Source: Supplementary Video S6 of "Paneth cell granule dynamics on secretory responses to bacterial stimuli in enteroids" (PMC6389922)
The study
The authors grow enteroids, closed three-dimensional cultures of small intestinal epithelium, from crypts of C57BL/6 mice. Paneth cells sit at the base of the crypt-like protrusions and contain granules about 1 µm across. The authors expose these cells to test agents either from the culture medium (basolateral side) or by microinjection into the enteroid lumen (apical side), and follow the granules by live imaging.

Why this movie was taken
It is the live-bacteria microinjection experiment. Salmonella enterica serovar Typhimurium ΔphoP, a defensin-sensitive strain, at 1 × 10^10 CFU/mL in PBS is injected through a needle (inner diameter 3–4 µm) into the lumen of a day 3–4 enteroid, in antibiotic-free medium at 37 °C. Single panel, greyscale differential interference contrast (DIC) on a confocal microscope; no fluorescent marker is shown. Scanning was at 15 frames/s; the printed clock (h:mm:ss) gives real time, 0:00:00 to 0:11:00. Scale bar 10 µm. PBS injection, filmed separately, is the control.

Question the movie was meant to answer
Do the Paneth cells and their granules change after live bacteria are put into the lumen, and if so, when and how?

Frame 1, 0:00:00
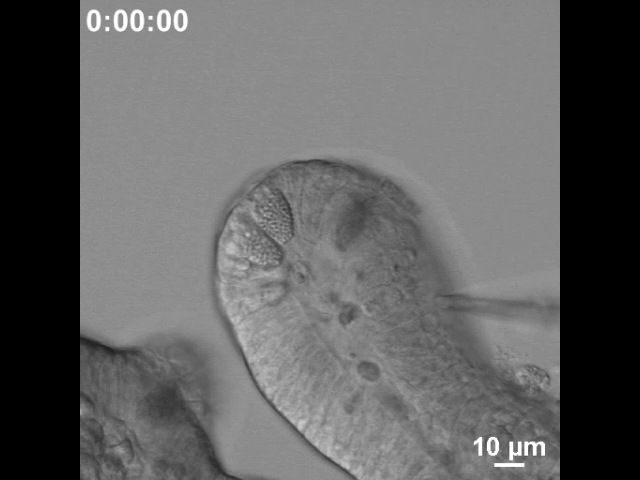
This crypt-like bud is a closed sac of one-layered epithelium: tall columnar cells stand with their bases toward the medium and their apices toward a narrow central lumen. Near its blind end, two wedge-shaped Paneth cells are recognisable without any label because their dense granules refract light differently from the surrounding cytoplasm. The granules crowd the tapering, lumen-facing part of each cell, the polarity expected of a secretory cell that delivers its cargo apically. A darker, blurred mass across the bud tip is probably another Paneth cell out of focus.

From other work, these granules carry α-defensins, lysozyme and other antimicrobials, and Paneth cells release them by exocytosis, typically after a rise in cytosolic calcium. The neighbouring stem cells, which cannot be picked out here, benefit from that defence and from Paneth-derived niche signals. The experiment asks whether live, defensin-sensitive Salmonella meeting the apical surface triggers this release.

For now the Paneth cells appear unstimulated, with full granule stores and no visible emptying. The lumen is slit-like and holds a few rounded bodies, probably shed cells or debris. The needle meets the opposite flank, but neither bacteria nor luminal swelling shows that delivery has begun.

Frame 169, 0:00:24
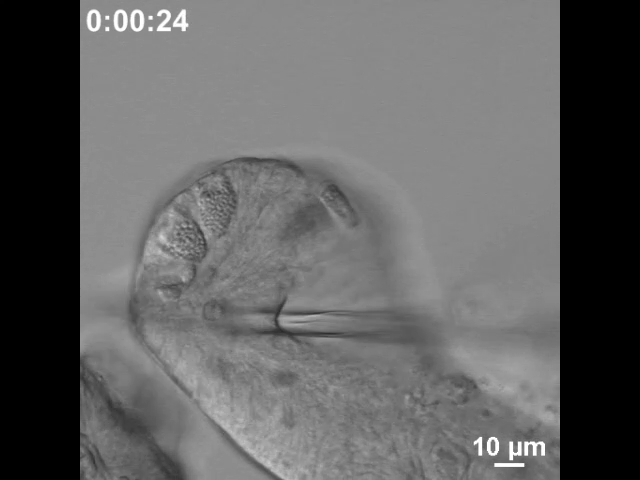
The epithelium is resisting the needle as a continuous elastic sheet, its cells held together by junctions and probably supported by cortical actomyosin and the basement membrane. From about 8 s its near flank folds inward around the tip, and by 24 s the whole bud has been pushed aside and bent, with its far wall drawn into a blunt corner in line with the needle. The sharp dark crease across the tip suggests that tissue is still draped over it; puncture into the lumen cannot be confirmed, and neither bacteria nor luminal swelling is visible.

The two Paneth cells are displaced and somewhat reshaped but remain packed with granules, so this mechanical load has not caused visible emptying. The lower cell's granules fade and return as the focal plane shifts, which argues against secretion. A slender granular body now clear at the opposite flank lies parallel to the tissue surface and does not span the wall from base to lumen as a Paneth cell would, so it is probably a cell fragment or debris stuck to the outside.

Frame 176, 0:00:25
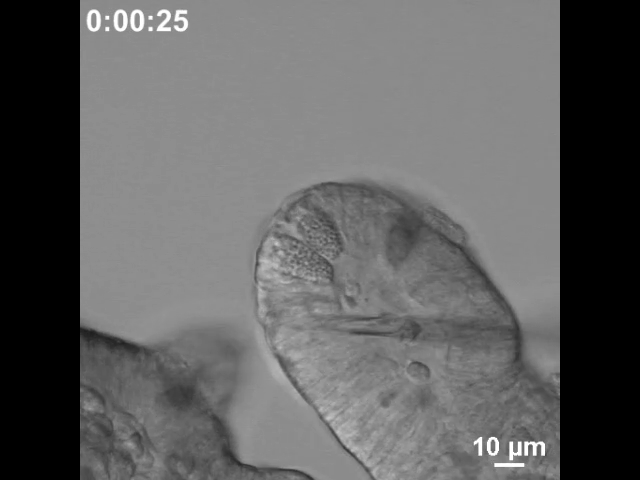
The epithelium has recoiled elastically within about a second: the far wall's blunt corner has rounded out, and the near flank has sprung outward along the needle's path. The tissue probably slid back over the shaft as the tip broke through, because the draped crease is gone and a dark track now crosses the wall into the bud's interior. Needle retraction, or a shift of the stage, could also contribute, since the neighbouring bud moved the same way. Exactly where the tip lies, and whether it opens into the lumen, remains unclear.

Both Paneth cells ride along with the tissue and still hold densely packed granules facing the lumen, so the sudden unloading has caused no visible emptying. Rounded luminal bodies have come into view, probably through refocusing, but no bacteria or clear luminal swelling marks delivery.

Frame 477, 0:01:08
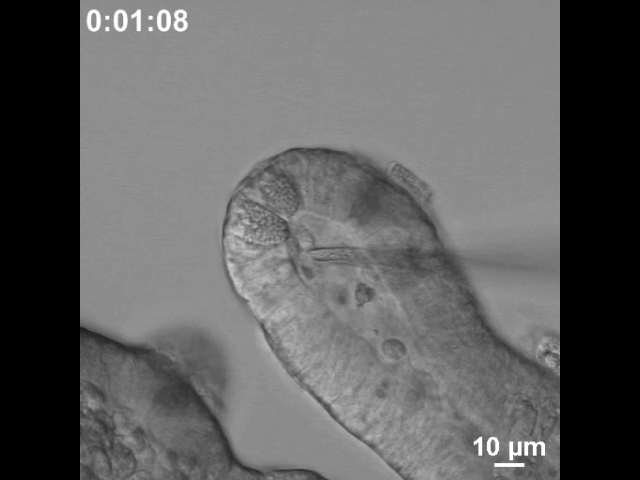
The tapered needle tip now lies inside the bud, apparently in the lumen and a few micrometres from the Paneth cells' apical ends. The epithelium relaxes and straightens until about 0:39, then holds nearly still around the shaft, so cell junctions and matrix seem to keep the pierced wall intact. Fine texture inside the needle may be the bacterial suspension, but single bacteria cannot be resolved.

The apical border of the far epithelium has come into view, and by 1:08 a pale, outlined space appears between the needle and the crypt base. This could be the lumen starting to open under injected fluid, but refocusing could also reveal it. Luminal bodies barely move after 0:46, so any flow is still weak.

Both Paneth cells remain packed: the upper one's granules soften as the lower one's sharpen, as a focal shift would produce. Puncture and needle proximity have therefore not triggered visible secretion.

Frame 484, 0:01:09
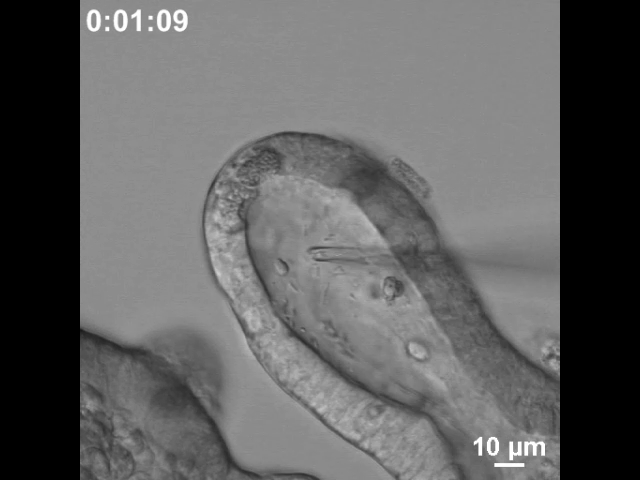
Fluid from the needle is inflating the lumen, and the epithelium stretches passively around it. In about one second the slit becomes a cavity roughly 45 µm across, far too fast for ion-driven fluid secretion or cell rearrangement. This confirms that the tip lies in the lumen. The far wall moves outward and thins markedly, its columnar cells becoming shorter and probably broader. The sheet shows no obvious tear, so junctions and the seal around the shaft are holding enough pressure to distend it.

Small rods and streaks, a few micrometres long, now appear near the needle mouth and far wall. They are probably the injected Salmonella, with streaks from those moving during the scan, though some may be luminal debris.

Both Paneth cells are flattened against the crypt base, and their granules spread along the wall. The lower cell's granules look coarser and looser, but stretching and refocusing could explain that. Granules remain abundant, and exocytosis cannot be established yet.

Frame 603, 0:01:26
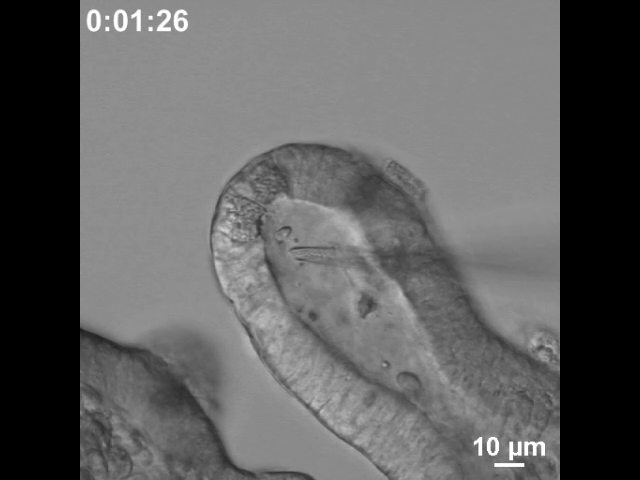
The epithelium recoils as luminal pressure falls. By 1:10 the cavity has lost about a quarter of its inflated width, the far wall has thickened again, from roughly 14 to 22 µm at its thinnest part, and its cells are columnar once more. Recovery within about a second fits elastic recoil, probably from cortical tension and the basement membrane. The injected fluid probably drained into the main enteroid cavity, though leakage around the needle is possible. The lumen then stays nearly constant and still wider than before injection.

The rods and streaks have vanished from the lumen, probably carried off with the fluid or out of focus. This is too fast to suggest killing by Paneth products, and the bacterial dose remaining here is unknown.

Both Paneth cells regain height with densely packed granules, so the lower cell's looser texture at 1:09 was mainly stretch or focus. Its apical end stays blunter than before the injection, probably because the open lumen still holds the crypt base spread. Dark, uneven material lines that end from 1:10 but barely changes afterwards: the cell's own shaded border, debris, or early release remain possible. No clear emptying follows in these first 17 seconds.

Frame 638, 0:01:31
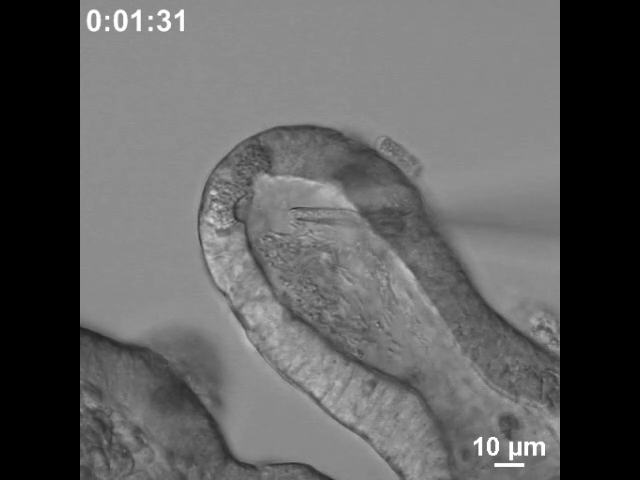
The needle has now delivered an unmistakable dose of Salmonella. A small puff of rods appears at its mouth at 1:30, and within about a second a dense cloud spreads down the lumen, far faster than swimming could carry it, so injected flow dominates. The luminal aggregate is swept tens of micrometres toward the main cavity through a widened neck, which supports drainage by that route. The lumen stretches again, from roughly 35 to 40 µm, and the far epithelium thins. The bacteria lie mostly downstream of the tip, with few visible at the Paneth cells' apices, although unseen contact and soluble bacterial products could already reach them.

A rounded, dark-edged pocket appears at the lower Paneth cell's apex, where dark material lay before. It could mark granule release or a swelling secretory compartment, but a displaced luminal body or a stretch-induced indentation is equally possible. Both cells flatten yet keep abundant granules, so secretion remains unproven until the tissue relaxes.

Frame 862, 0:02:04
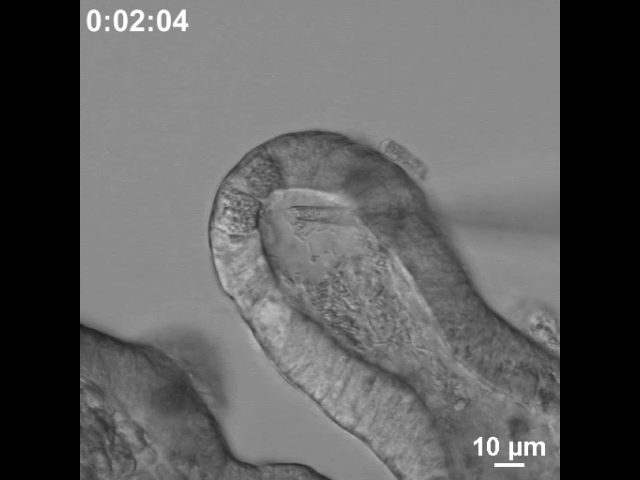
The epithelium is recoiling as injection pressure dissipates, narrowing the lumen from about 40 to 35 µm and letting the far wall thicken slightly. Unlike the three-second recoil before, this takes most of the half minute, perhaps because the needle is still trickling and the neck drains slowly; scattered rods persist near its mouth.

The Salmonella cloud stays dense, with no visible lysis, but its edge retreats more than 10 µm from the crypt base, mostly by 1:48. A rounded luminal body also travels to the neck by 1:43 and then lingers, so weak outflow probably carries both. Fluid secreted by the crypt could contribute, but cannot be separated from needle flow.

The lower Paneth cell regains its height with granules still packed, and its apical pocket shrinks to a small dark notch. That reversal favours stretch-induced indentation over substantial granule discharge, although minor exocytosis remains possible. The upper cell also keeps its store, so about half a minute after the dense dose neither cell shows clear emptying.

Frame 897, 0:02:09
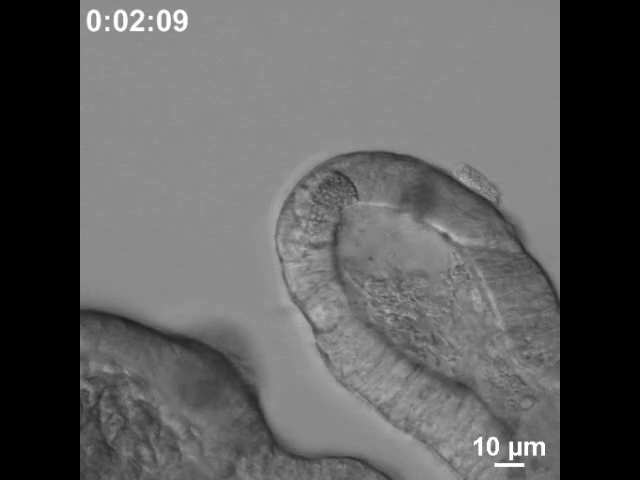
The epithelium keeps its lumen open after the needle is withdrawn, which happens by 2:06. The cavity stays roughly 35–40 µm wide, with no sudden collapse and no visible plume of bacteria outside the bud, so the puncture has probably closed elastically as neighbouring cells pressed together. A small leak out of focus remains possible. A stepped fold in the apical border of the pierced flank may mark the needle track, but whether junctions have resealed cannot be seen. The neighbouring bud shifts about 20 µm in the same direction, so this is mainly tissue drag or stage movement.

Most Salmonella remain as a dense cloud, still about 20 µm from the crypt base, with a few specks nearer the Paneth cells. Withdrawal ends the injected flow, so swimming, diffusion and any secretion can now matter more.

The upper Paneth cell's granules sharpen while the lower cell's blur, as refocusing would produce. Both cells remain granule-filled, so withdrawal causes no obvious emptying.

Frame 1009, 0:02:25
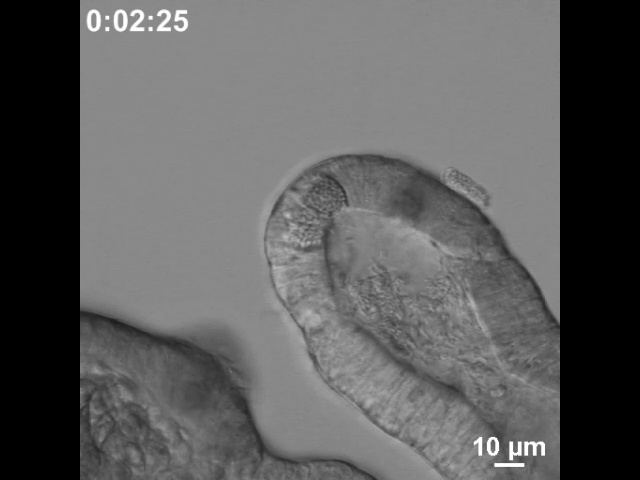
The epithelium keeps the lumen open and sealed: about 20 s after needle withdrawal the cavity is still roughly 35–40 µm wide, and no bacterial plume appears outside. The stepped fold on the pierced flank persists, so the tissue holds its shape there, but junctional repair cannot be judged.

With the injected flow gone, the Salmonella spread more evenly across the lumen but barely advance toward the crypt base, where a zone of about 20 µm holds only scattered rods. Freely swimming Salmonella typically cover that distance within a second or two, so most are probably poorly motile after preparation, or trapped in luminal mucus. Diffusion alone would carry a rod only a few micrometres in this time. The cloud shows no visible thinning or lysis.

Both Paneth cells stay packed. The lower cell's granules are sharp again, confirming that their earlier blur was focus. Nearly a minute after the dense dose there is still no clear emptying, though the few bacteria near their apices may make the stimulus weak.

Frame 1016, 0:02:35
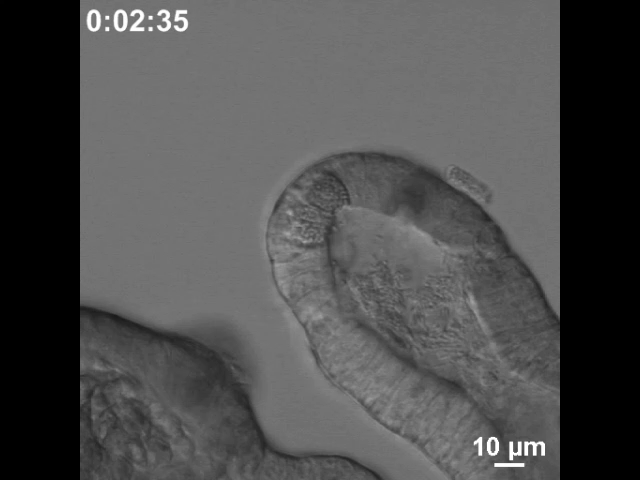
The crypt shows no visible response over these ten seconds. The lumen stays about 35–40 µm wide and the epithelium keeps its thickness on both flanks, so the pierced wall still holds without measurable drainage. The whole field darkens evenly, including the medium, so this is illumination rather than a change in the cells.

The Salmonella cloud keeps nearly the same leading edge, still about 20 µm short of the crypt base. That steadiness supports weak net motility or confinement by mucus, and it gives no sign of a secreted flow sweeping bacteria away. The rods remain distinct, without obvious lysis.

Both Paneth cells retain full granule fields. Individual granules look slightly softer in the upper cell and more clustered in the lower one, but a small focal shift would do that, and neither cell shrinks or opens an apical cavity. About a minute after the dense dose, any exocytosis must be too small to resolve here, or has not begun.

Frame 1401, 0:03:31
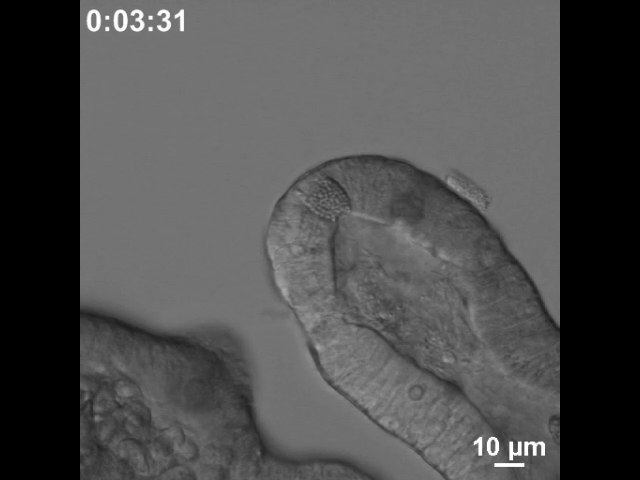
The crypt still shows no resolvable secretory response, about two minutes after the dense dose. The upper Paneth cell is the best evidence: its granules, each near 1 µm, are now crisp and packed right up to the apical tip, with no gaps, shrinkage or cavity.

The lower Paneth cell's granules have disappeared from view, but this is probably not discharge. They faded by 2:45, returned in full at 2:53, then faded again through 3:22 as the optical plane moved, while a rounded body about 5 µm wide reappeared in the columnar epithelium in step with that first fading. Secretion could not refill a store in eight seconds. The cell's state after about 3:13 is simply unknown.

The lumen has begun to deflate: its width at mid-length falls from about 43 µm at 2:35 to 37 µm at 3:31, as the wall on the injected side eases inward. Fluid is probably draining through the neck or being absorbed, and a slow leak at the puncture cannot be excluded. The Salmonella look sparser and less distinct by 3:31. Refocusing, settling or slow dispersal could all produce that, so it cannot be read as killing.

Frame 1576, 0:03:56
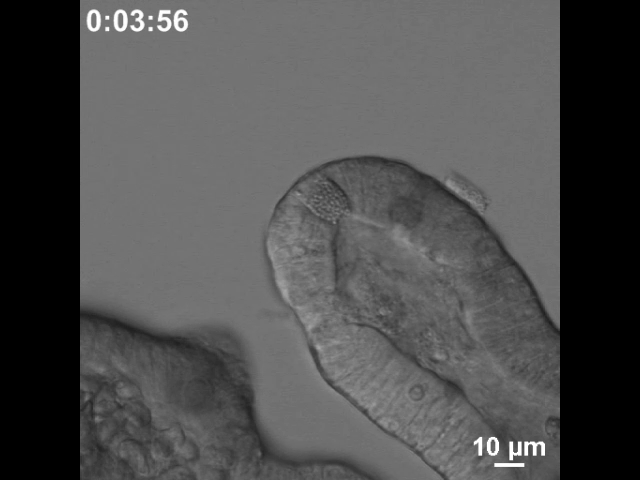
The upper Paneth cell still holds its granule store, nearly two and a half minutes after the dense Salmonella dose. Its granules stay crowded in the same wedge, and the cell neither shrinks nor opens a cavity. By 3:56 the outermost granules at its apical tip look less crisply bounded. Release of a few granules there is possible, but a slight focal drift is likelier, since another small rounded body comes into view in the near columnar epithelium. The lower cell's granules remain out of view, so its state is still unknown.

The epithelium goes on relaxing around a shrinking lumen, which narrows from about 37 to 34 µm at mid-length without any abrupt step. The bud's outer width also shrinks slightly, so the sac is losing fluid, whether down the neck, by absorption or by a slow leak.

The Salmonella cloud gradually loses its fine, evenly scattered rods, and the remaining texture is concentrated in two coarse patches along the pierced flank. The bacteria may be settling out of the plane or collecting on mucus and shed material. Clumping by Paneth antimicrobials is conceivable, but no release has been seen to support it.

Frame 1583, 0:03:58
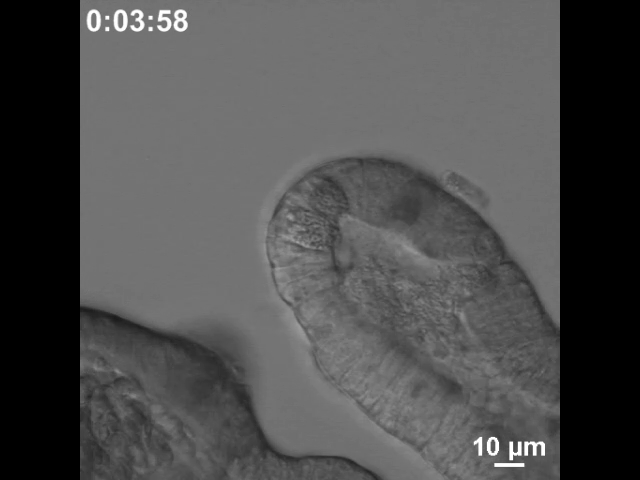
The lower Paneth cell has kept a large granule store, about two and a half minutes after the dense Salmonella dose. Its granules return to view within two seconds, as the upper cell's granules soften and the rounded body in the columnar epithelium fades. A cell could not synthesise and pack a new store that quickly, so this resolves the earlier uncertainty: its granules had been out of the optical plane, not discharged. They look coarser and more streaked than the upper cell's did, but the changed plane prevents reading this as swelling or partial release.

The Salmonella also reappear as a dense field of rods filling much of the lumen. The sparse, patchy cloud at 3:56 therefore reflected mostly the depth being viewed, with no need to invoke killing or clumping. The cloud's edge now lies roughly 10 µm from the lower cell's apex, so bacterial products could readily diffuse there, yet neither Paneth cell shows clear emptying.

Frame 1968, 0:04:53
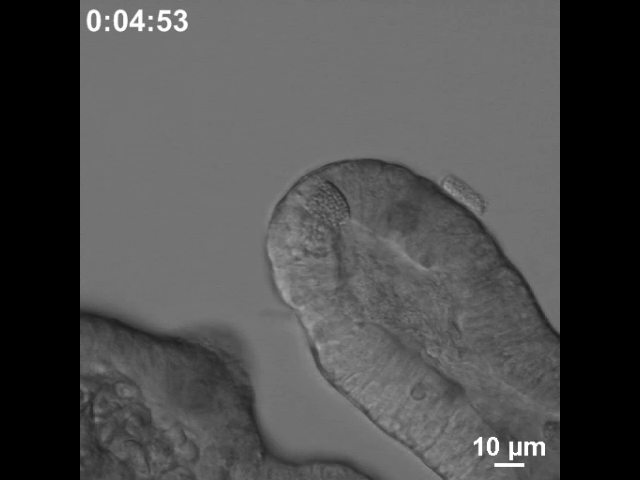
Neither Paneth cell shows clear secretion, nearly three and a half minutes after the dense Salmonella dose. The upper cell gives the stronger evidence: from 4:06 to 4:44 its granules stay individually resolved and crowded up to the apical membrane, with no gaps or shrinkage. A single small granule-like body sits at the very tip from about 4:25 and is no longer distinct at 4:53. It could be a granule poised for exocytosis, but focus also shifts then, so its loss does not show release.

The lower cell's granules fade by 4:25 and partly return at 4:53 as the upper cell's soften, repeating the exchange expected from focal drift. They look sparser than at 3:58, but an intermediate optical plane explains that better than partial discharge.

The lumen is still open but keeps deflating, from about 34 µm to just under 30 µm at mid-length, as both walls close in. This brings the remaining Salmonella nearer to the Paneth cells' apices without any swimming. The rods blur into finer texture, which probably reflects depth, crowding or dispersal; killing cannot be inferred without visible lysis or granule release.

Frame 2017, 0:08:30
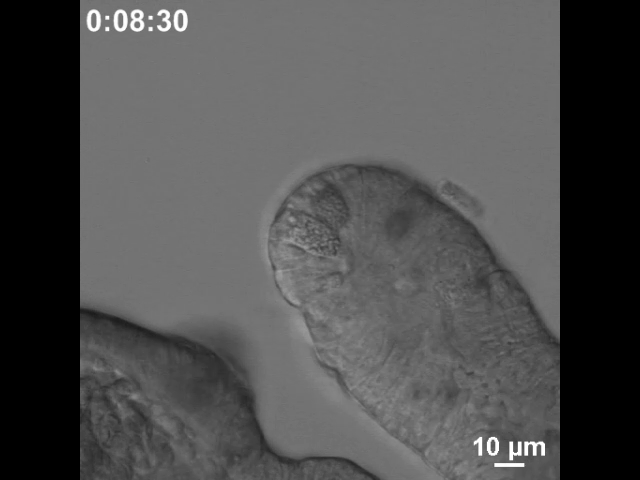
The lumen has closed almost completely by 8:30, about seven minutes after the dense Salmonella dose. At 4:59 a bright apical border and a field of rods still marked an open cavity; the clock then jumps to 8:30, where both are gone, leaving one small granular patch near the far flank. The optical plane closely matches that of 3:58, when the cavity was wide open, and the cavity was already narrowing steadily before the jump. This is therefore mainly real deflation, with fluid draining toward the main lumen, being absorbed or leaking slowly. Any bacteria left here would be squeezed toward the apical surfaces or carried out, and killing cannot be inferred.

Neither Paneth cell has visibly emptied. The lower cell's granules came back within about a second at 4:58 as the upper cell's softened, which again shows that their sparse look at 4:53 was focus, not partial discharge. Across the gap the lower cell keeps a wedge of crowded granules up to its apex, although release of a few could have gone unseen. The upper cell still shows granules, but too softly to judge.

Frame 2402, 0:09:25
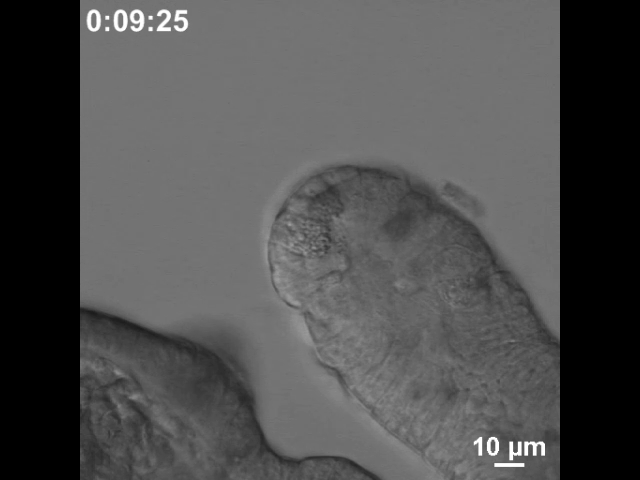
The crypt base now gives the first credible hint of apical secretion, about seven and a half minutes after the dense Salmonella dose. Both Paneth granule fields hold their wedges until about 8:53. The lower cell's field then becomes blunter and draws back about 2 µm by 9:06, reaching 3–4 µm by 9:15; the upper cell's recedes by about 4 µm, and a pale space opens between the two apices. The neighbouring bud and the opposite flank stay unchanged through 8:53–9:06, so this retreat is a local event and not a focal shift, although a slight focal step follows at about 9:14.

Exocytosis of the most apical granules would do this. By 9:17 loose, fine specks lie just beyond the lower cell's edge and persist at 9:25; they could be discharged contents, or bacteria confined in the closed lumen. However, many granules move together with neighbouring cell borders by about 2 µm, so the crypt base is also shifting bodily, perhaps contracting or settling. Any release is partial, because most of each store remains.

The delay may reflect bacteria or their soluble products slowly reaching the apices, probably followed by a calcium rise, which DIC cannot show. The bacteria themselves cannot be resolved, so their fate is unknown.

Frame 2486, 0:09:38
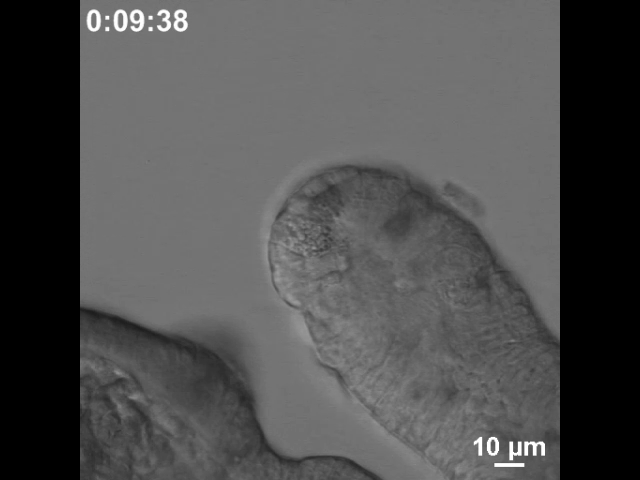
The lower Paneth cell's apparent release has neither become a burst nor reversed. Through 9:38 its granule field stays blunt and set back from the apex while most of the store remains, which fits slow, partial exocytosis better than all-at-once emptying. A few coarse profiles at the field's apical edge become less distinct after 9:30. They could be individual granules fusing, but the whole field also softens slightly, so no single release event can be claimed.

The fine specks beyond that edge still sit within a few micrometres of it. Free particles that small should have begun to scatter over 13 s, so they are probably held in viscous secretion or mucus, or replenished. They could also be granules still inside the cell's apex, which makes the case for expelled material weaker than I suggested.

The upper cell's granule mass looks slightly paler and more ragged toward the lumen. That might be gradual loss, but its soft focus prevents a firm reading.

